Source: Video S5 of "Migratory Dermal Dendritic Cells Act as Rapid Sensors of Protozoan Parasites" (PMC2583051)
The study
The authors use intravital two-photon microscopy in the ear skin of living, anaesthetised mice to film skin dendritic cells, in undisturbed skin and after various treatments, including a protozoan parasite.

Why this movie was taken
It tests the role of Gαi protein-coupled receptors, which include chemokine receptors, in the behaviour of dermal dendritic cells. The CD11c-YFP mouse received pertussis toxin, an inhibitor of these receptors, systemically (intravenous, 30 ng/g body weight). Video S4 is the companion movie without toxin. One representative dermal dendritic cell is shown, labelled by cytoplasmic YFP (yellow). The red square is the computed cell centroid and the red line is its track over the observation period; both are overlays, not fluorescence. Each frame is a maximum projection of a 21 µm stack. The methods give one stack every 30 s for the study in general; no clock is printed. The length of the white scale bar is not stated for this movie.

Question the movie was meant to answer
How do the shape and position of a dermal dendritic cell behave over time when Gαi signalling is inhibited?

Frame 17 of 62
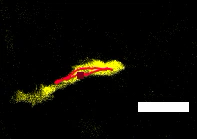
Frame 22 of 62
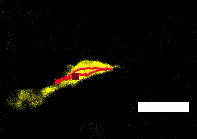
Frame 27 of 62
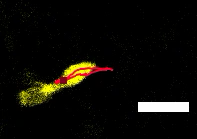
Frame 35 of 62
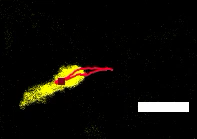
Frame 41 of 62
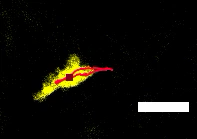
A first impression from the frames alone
The notch in the cell body seems to re-form at the same tissue position when the body returns. Seen: in frames 14-18 the body is split into two bright lobes by a notch that stays put while the rear lobe drains past it. After the out-and-back trip, frames 58-60 again show two bumps on that margin, with a shallow notch at almost the same field position. The notes left open whether the first notch was a contractile constriction or a tight spot in the matrix, and they did not mention the second one. Inference: a contraction ring belongs to the cell and should not return to the same tissue position about 20 min later (assuming 30 s per frame), so a fixed object such as a collagen bundle, fine vessel or nerve fibre pressing on the cell is favoured. The second notch is shallow and judged by eye.

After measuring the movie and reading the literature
A dent reappears at one tissue spot
In one toxin-treated skin dendritic cell that moved away and came back about 20 minutes later, a shallow dent formed in its upper edge at almost the same place both times, but dents that stay put are common in these crawling cells, so one return does not show that a fixed object presses on the cell.

What cannot be tested comes first: this movie has no collagen, vessel or myosin signal and no separate z-planes, and it holds one cell and one return. The cause of the dent is therefore open.

The dent itself is real. In frames 14-19 the upper edge of the dermal dendritic cell is notched at x 103-105 while the rear slides past at 1.5 px per frame. After the cell has left the spot (frames 27-43) and returned, a notch of similar depth, about 2 px, holds x 103-104 in frames 53-60. A second detector puts the two 2.2 px apart. Fig 4A times this cell to 30:00, so the return took 17-20 min. The red overlay is not the cause: it is the same in frames 4-12, when there is no notch.

The first reader argued that a ring carried by the cell is unlikely. That part stands for this cell. But it does not follow that a fixed object presses on it. Dents generally keep to the tissue frame here: 17 of 24 tracks in S5 and 50 of 76 in S3 moved at under half the cell's speed. With matched gates the tissue frame still wins, 21% against 5-12% in S5 and 15.8% against 5.9% in S3. Stationary side bumps are known in Dictyostelium (PMC3305346). Against my reading, most dents are briefer than these two.

Recurrence is the only evidence particular to an object, and it is thin. Random placing hits the early spot within 2 px in 30% of draws. One of three revisited notch spots recurred, against 4 of 22 ordinary outline spots. Bright cytoplasm filled the site in frames 6-12 and partly again in frame 62, which is hard to square with a rigid object in that plane. In S3, where collagen is imaged, 19 stationary notches had no extra collagen beside them (0.93 against 0.94), a weak null without a positive control. For an object: the dip in frames 1-3, the long hold in frames 53-60, and a hook-base concavity that also returns within about 4 px.

The paper passages I read describe back-and-forth movement after toxin but not the notch, and Fig 4A skips the frames that show it. S3, S6 and S7 offered one revisit in 91 spots, so repetition is untested. I judge the ordinary reading more likely, and an object at about one in four. Collagen imaging of unprojected stacks of cells that go and return would decide it.

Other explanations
1. Fixed tissue object (collagen bundle, vessel, nerve) indenting the flank. About 24%. For: same x within 1-2 px in both directions of travel after 17-20 min; one-sided dent early; dip in frames 1-3; a second concavity at the hook base also returns about 4 px away ((131.2,59.7) to (132.3,63.7)). Against: the place was filled in frames 6-12 and partly in 62; recurrence not above chance; in S3 no collagen excess at 19 stationary notches, though that null is weak: coarse resolution, time-median signal, no positive control, and blind to vessels and nerves. A soft fibre, or one hidden in depth by the 21 µm projection, is not excluded.
2. Contractile ring carried by the cell. About 3%. Against: the notch keeps to the field while the body moves, and the lower margin does not pinch in frames 14-19. A ring anchored to the matrix is not excluded; no myosin label.
3. Overlay, compression, drift or noise. About 5%. Against: absent in frames 4-12 under the same overlay; stable at three thresholds and in a second detector.

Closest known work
Nearest: PMC3305346 (opened, passages). In migrating Dictyostelium, curvature bumps at the cell sides are stationary relative to the surface. Same: outline features stay put while the cell moves past. Differs: amoeba on a flat surface, bumps rather than notches, no return visit. Left as new: one return of one notch, in one mouse dermal dendritic cell in living skin.
PMC9376816 (opened, passages): nuclei form transient deep local invaginations around posts and single collagen fibres. Same: the mechanism the first reader proposed. Differs: nuclei, in vitro, obstacles visible, no return.
PMC12307229 (opened, passages): dendritic cells under local compression build a central actin pool and deform collagen. Differs: no recurring notch in the passages read.
PMC3581585 (opened, passages): dermal dendritic cells with labelled ear dermis; no notches in the passages read.
PMC12140350, PMC12889812 (not opened; search openings only): leukocyte confinement by surrounding cells.

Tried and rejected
Overlay as cause: rejected, notch absent in frames 4-12 under the same track. Whole-outline return: overlap of frame 1 with frames 53-62 is only 0.51-0.54, so the whole shape does not return. Recurrence in S3, S6, S7: almost no revisits. S4 notch tracking: no tracks, uninformative. Collagen at stationary S3 notches: no excess, weak test. Left-patch drift estimate unstable, not used. First script failed on an import.

